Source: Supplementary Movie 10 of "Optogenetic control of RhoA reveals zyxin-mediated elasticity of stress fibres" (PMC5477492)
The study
The authors use light to recruit a RhoA-activating protein (the DH domain of the GEF LARG) to a chosen patch of plasma membrane. With live imaging, traction force microscopy and physical modelling, they study how actomyosin stress fibres respond mechanically to local RhoA activation.

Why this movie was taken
It tests the role of zyxin, a mechanosensitive protein of stress fibres and focal adhesions. The cell is a mouse embryonic fibroblast from zyxin(-/-) mice, expressing the optogenetic probe and mApple-tagged myosin light chain (MLC), shown in greyscale; brighter means more labelled myosin. Single-panel confocal view. The standard protocol is one image every 20 s: about 15 min baseline, 15 min local activation with pulses of 405 nm light, then 15 min without activation. A white box marks the activated region. Printed clock in min:sec, 00:00 to 45:20; scale bar 10 µm.

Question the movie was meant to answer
In a cell without zyxin, how do myosin and the stress fibres behave before, during and after local RhoA activation?

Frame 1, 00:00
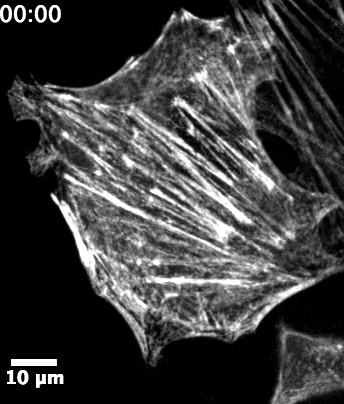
This fibroblast pulls on its substrate with stress fibres, bundles of actin crosslinked by alpha-actinin and contracted by myosin II, most of them anchored at focal adhesions. RhoA sets their tension: through ROCK it promotes phosphorylation of myosin light chain, and through formins it drives actin assembly. In normal fibroblasts, zyxin gathers at adhesions and at overstretched points along fibres, where it brings in alpha-actinin and VASP to reinforce and repair the bundle. This cell lacks zyxin, so recruiting the LARG DH domain to one patch of membrane will ask whether its fibres can bear a local rise in contractility and return to their earlier state, or whether they slip, flow or break.

Before any activation, the cell is already contractile. Labelled myosin fills a dense, nearly parallel array of thick bundles crossing the cell body, with finer fibres and scattered myosin clusters between them, so losing zyxin has not prevented stress fibre assembly here. Myosin-rich cables also line several edges, which curve inward between pointed corners; this is the shape expected when tension pulls the margin in between adhesions, although adhesions are not labelled. A single frame cannot show whether the array is mechanically steady, which the baseline will test.

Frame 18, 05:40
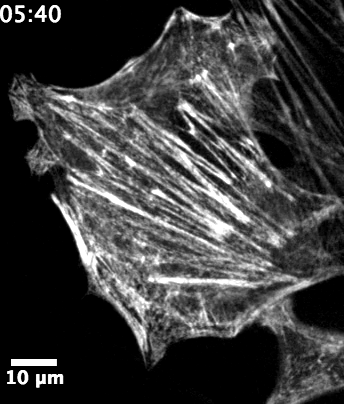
Without zyxin, the stress fibre network still holds its unstimulated tension. Over nearly six minutes of baseline, the same thick myosin bundles can be followed across the cell body, keeping their order and orientation, with no obvious break. They are not completely still: myosin on fibre segments at both ends of the array creeps toward the cell's middle at under 0.1 µm/min. Because the two sides converge, this is slow contractile flow rather than drift of the whole cell, and it is the background on which any response must be judged. So zyxin is not needed to keep these fibres intact under resting load, though that does not test whether they can bear extra.

The clearest change is at the margin. A neighbouring cell pushes a narrow protrusion toward the lower edge in the first two to three minutes, reaches it, then broadens there. Meanwhile this cell's edge draws in slightly and straightens into a more distinct myosin-lined cable, probably because a weak local attachment gave way under cortical tension. Contact might contribute, but the retraction could be independent. This drift precedes activation, so later movement at this edge cannot automatically be credited to RhoA.

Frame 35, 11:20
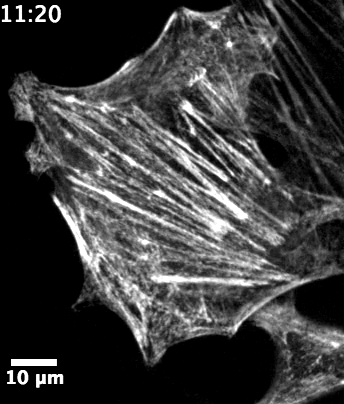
The stress fibre network stays near mechanical balance, with no visible break after more than eleven minutes of baseline. The main bundles keep their order and direction while the slow convergence of fibre myosin toward the cell's middle continues, at roughly 0.1 µm/min on the side opposite the free left margin and less on the margin side. The short thick fibre near the lower edge joins in: its inner end creeps about 0.7 µm toward its other end, by slight shortening or slip, or by myosin turnover at the tip. This steady creep sets the background against which activation must be judged.

The margin remains the more dynamic part. At the lower left, the cell extends a thin spike from about 07:40, and a small myosin-containing web fills in behind it by 09:20 and then persists. Local actin polymerisation probably drives it, perhaps with a new adhesion at the tip. Beside the neighbour, whose protrusion keeps broadening, the myosin-lined edge bows further inward while its corner holds, as expected for a contractile cable between anchors. No activation box has appeared, so these changes are spontaneous.

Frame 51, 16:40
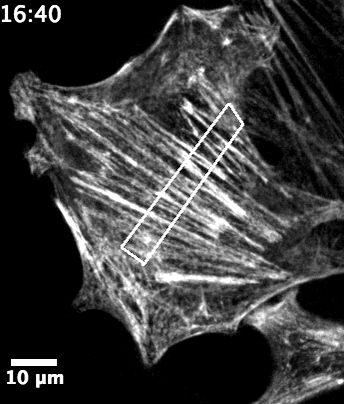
RhoA activation has begun, and the stress fibre network is already answering. The box appears at 15:20, laid as a strip across the middle of many parallel fibres. Within about 40 s myosin begins to rise along the whole strip, and by 16:40 it stands roughly 15–25% above its earlier level, with no such rise outside. Recruited LARG DH has probably loaded enough RhoA with GTP for ROCK to start phosphorylating myosin, so the lag between signal and motor response is well under a minute and a half.

Fibre segments on both sides also start to move faster toward the strip, about 0.3 µm in the first 80 s on the side of the free left margin, several times the baseline pace there. Extra contraction in the strip pulling in its neighbours would produce this. The bundles still run continuously through it.

The short thick fibre's inner end has crept just under 1 µm further, mostly before the light, continuing its baseline drift. At the lower left, the web behind the spike had also broadened before activation, probably through continued actin-driven spreading.

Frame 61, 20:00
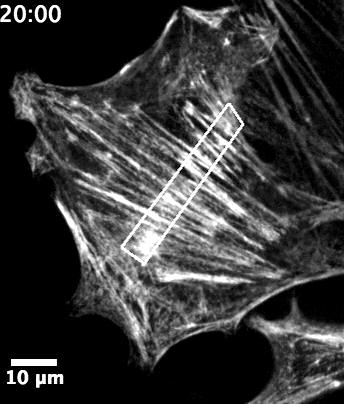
Local RhoA activation is now driving myosin strongly into the illuminated strip and pulling the fibres toward it. The lower half has gained about 65% and is nearing its limit; the middle has gained 40–50%, while the upper end, which started dim, has more than doubled and is still climbing. The lower end looks most intense, but the response runs along the whole strip; display saturation hides some of the gain. This fits ROCK promoting myosin phosphorylation and filament assembly, with new RhoA-driven actin giving those filaments more to bind.

Myosin on both sides now flows visibly inward. Between 16:40 and 20:00, segments 9–13 µm from the strip's centre line move about 1.2 µm on the side of the free left margin and 0.8 µm on the other, 0.25–0.35 µm/min. The outer end of the thick bundle crossing the strip's lower part shifts inward by about 1 µm and dims. So accumulation probably combines local recruitment with contractile delivery along the fibres. The main bundles remain continuous, without visible failure.

The neighbour withdraws its broad protrusion, leaving a thin spike. The timing follows activation, but a spontaneous retraction is equally plausible.

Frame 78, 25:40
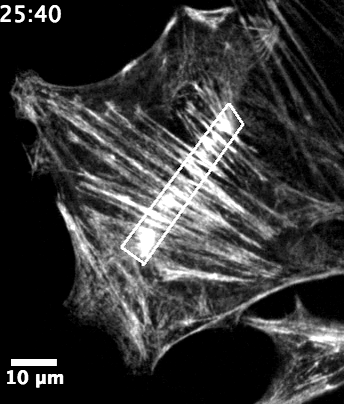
Activated RhoA now holds dense myosin along nearly the whole strip. The upper end finishes its rise by about 22:00, the middle patches fill in more gradually, and the lower end stays intense. Sustained ROCK signalling is probably assembling and retaining myosin there, while accumulation levels off.

The fibres keep feeding inward from both sides. In this interval, segments 9–13 µm from the strip's centre line move a further 1.1–1.4 µm toward it, about 0.2 µm/min, and the segments left behind become thinner, dimmer and more separated. Because myosin features within the fibres move, this is real contractile flow or slip, not just dimming at the tips. On the free-margin side the fibre ends draw away from the edge, which hardly moves, opening a myosin-poor zone between them. Most large bundles can still be traced through the strip without a clear break, so lacking zyxin has not caused wholesale failure under about ten minutes of activation.

Near the lower neighbour, the cell's pulled-out corner shrinks and its cable straightens, consistent with a weak tether loosening. Beside the fainter neighbour on the far side, the small open gap fills with faint lamella, probably independently. The earlier edge drift makes RhoA's role at the lower edge uncertain.

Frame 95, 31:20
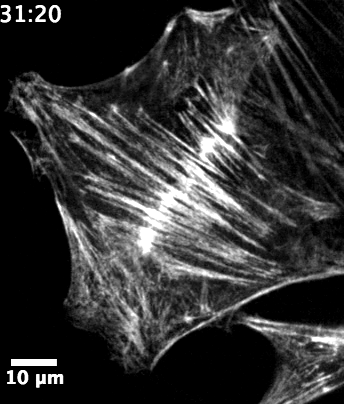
The activating light has stopped, but the myosin it gathered has not yet dispersed. The box is last seen at 30:00 and gone by 30:20, and at 31:20 the strip still holds nearly all of its gain. Released LARG DH should let RhoA activity fall, but filaments already packed onto actin probably disassemble more slowly. The strip still pulls for now: fibre myosin on both sides keeps moving inward at about 0.15 µm/min in the first minute without light.

Late in activation, the network had kept yielding toward the strip, though more slowly. Segments on both sides moved another 0.4–0.7 µm between 25:40 and 30:00. Summed over the illumination, those 9–13 µm from its centre line travelled about 3.5 µm on the free-margin side and 2.7 µm on the other, far above baseline creep. The short thick fibre near the strip's lower end dims, and its inner end splays toward the myosin there. At the upper end, myosin condenses into two foci where thin fibres converge. The large bundles remain continuous, so this looks like contractile flow or slip rather than breakage.

At the left margin, the cell extends the web upward as a thin strand, probably by independent spreading. Whether the displaced fibres recoil is the next test.

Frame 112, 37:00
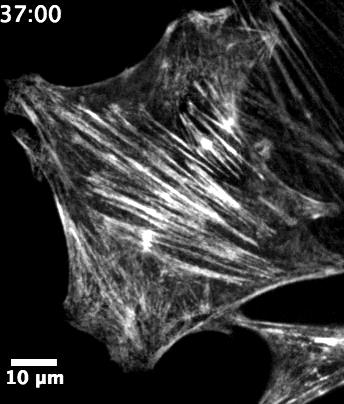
The illuminated strip is losing its extra contractile machinery as RhoA signalling decays. Myosin begins to fall about two minutes after the light stops. Through the middle the band breaks up by about 34:00 and has lost about two thirds of its gain by 37:00, whereas the ends keep half or more. Probably ROCK activity drops, phosphatase dephosphorylates the light chain, and filaments disassemble or redistribute. Three compact foci persist, one at the lower end and two at the upper end, perhaps because their myosin and actin are too tightly packed to turn over quickly.

Inward flow nearly stops, but the fibres do not spring back: most tracked segments stay within a few tenths of a micrometre. The outer end of the thick bundle shifts a further 1.6 µm inward, and one opposite end about 1 µm. This favours slip or remodelling over elastic return.

Most bundles sharpen slightly and run through the former strip unbroken. Toward its upper end, however, one strand of a large bundle loses its myosin between about 33:40 and 37:00, leaving a dark gap a few micrometres long and a blunt end. This could be a local separation, which unrepaired strain sites in zyxin-null fibres can undergo (PMC3749209), or just myosin loss.

A fine myosin cable parallel to the left margin grows clearer across the zone the fibre ends have left. A thin web returns under the lower contact edge, probably independently.

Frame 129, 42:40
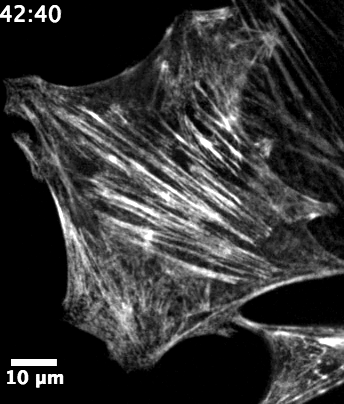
The cell is now dismantling even the densest myosin left by activation. The compact foci shrink steadily rather than breaking apart: the lower one loses most of its bulk between about 39:00 and 42:40, and its remnant lines up with the fibre passing through it. At the upper end, one focus fades and the other narrows into a streak along its fibre. This weakens any idea that they were locked aggregates. They were more likely slow-turnover filament stacks, now disassembling or being drawn back into bundles as RhoA-ROCK signalling falls.

Most large bundles stay continuous and nearly still, so the network has largely settled without zyxin, but not into its exact earlier layout. On the free-margin side, fibre segments still creep inward by about 0.4 µm. One fibre toward the upper edge gradually loses myosin from its outer end. The gap that opened in the large bundle nearby persists, dark and bounded by that bundle's blunt end, while parallel strands pass beside it; it is not refilled. Without actin or adhesion markers, slip, disassembly, separation and sideways bundling cannot be told apart, but there is no obvious elastic recoil.

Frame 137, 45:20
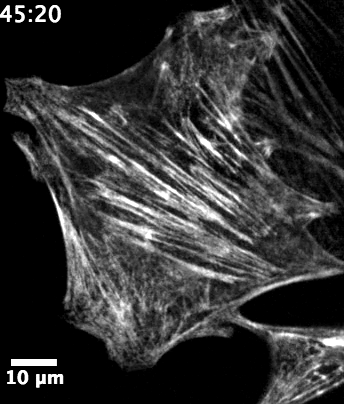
The fibroblast ends the recovery with its stress fibre network settled and no late elastic return. In these last minutes, most large myosin bundles keep their course through the former activation strip. Their segments move by less than about 0.2 µm, and the earlier inward displacement is not reversed about 15 minutes after the light stopped. The small remnant of the lower focus persists on its fibre. The upper streak also remains, while the thin fibres around it fray and cross-link by fine strands. Faint myosin creeps into the dark gap's edges, but the bundle beside it does not regain its outward continuation.

Without zyxin, then, this cell still gathers and mostly clears RhoA-driven myosin, and most main bundles survive the load. The missing net recoil is consistent with viscous slip rather than stored elastic strain, although some fine myosin close to the former strip did spread outward. In this study's movies of a zyxin-restored cell and an NIH 3T3 fibroblast, myosin next to the strip flows back 1–1.7 µm on one side after the light stops, but not on the other, and the 3T3 side already drifted outward beforehand. The contrast supports a role for zyxin in elasticity, but one cell of each, without actin or adhesion markers, cannot prove the mechanism.

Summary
The fibroblast holds tension in parallel stress fibres contracted by myosin II; RhoA sets that tension through ROCK and formins. During baseline (00:00–15:00), the zyxin-null network keeps its order, with slow convergence of fibre myosin toward the cell's middle (about 0.1 µm/min or less) and spontaneous edge remodelling. Light recruits LARG DH to a strip from 15:20 to 30:00. Myosin rises along the strip within about 40 s, nears its plateau by 22:00 at both ends and later in the middle, while fibre segments outside thin and dim. Fibre myosin on both sides flows toward the strip, fastest early (0.25–0.35 µm/min), travelling about 3 µm during illumination, without a visible break in the large bundles. After the light stops, the flow nearly ceases and the middle loses about two thirds of its gain by 37:00. Three compact foci persist at 37:00, then shrink into their fibres by 45:20. The fibres do not, on the whole, return, and one strand of a large bundle develops a lasting myosin gap. The cell thus reverses most of the myosin gain but not the displacement, as expected if its fibres slip or remodel under load.

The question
Partly answered. Before activation, zyxin-null fibres are intact and creep only slowly (00:00, 11:20). During activation, myosin gathers in the strip and fibres on both sides flow toward it (20:00, 25:40). Afterwards, myosin mostly clears, but net recoil is not evident (37:00, 45:20). The outer end of the thick bundle crossing the strip's lower part ends about 8 µm inward of its starting place: about 1 µm before activation, 4 µm during it and 2–3 µm after, so not all is RhoA-driven. In this study's zyxin-restored and NIH 3T3 movies, myosin beside the strip flows back 1–1.7 µm on one side, but not the other, and the 3T3 side drifted outward already. That supports a zyxin role, but needs many cells; slip versus disassembly needs actin and adhesion markers.

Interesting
1. Compact myosin foci outlast the band between them (37:00), then shrink into streaks along fibres (45:20). They may be tightly stacked, slow-turnover filaments. The persistence is clear, the mechanism uncertain. FRAP of MLC and ROCK inhibition after activation would test it.

2. The thick bundle's outer end keeps moving inward after the light stops (31:20 to 45:20), while the nearby margin does not follow it. This could be residual RhoA activity, adhesion disassembly or continued baseline creep. The shift of the end is clear, but it exceeds that of most myosin features along the fibres, so some may be loss of myosin at the tip. A RhoA biosensor, paxillin imaging, traction measurements and unilluminated zyxin-null cells would separate these.

3. The lower-left margin changes from a sharp myosin-lined cable (00:00) to a broad web over a finer mesh (45:20). This could reflect Rac-driven spreading as local cable tension falls. The change is clear and began before activation, so a link to light is doubtful. A Rac biosensor and unilluminated controls would test it.

4. One strand of a large bundle loses its myosin within about four minutes (33:40 to 37:00), after the light is off, leaving a gap that does not refill. In zyxin-null cells, strain sites repair poorly and break more often (PMC3749209), so this may be a local failure, but myosin loss alone would look alike. Actin and paxillin imaging would tell.

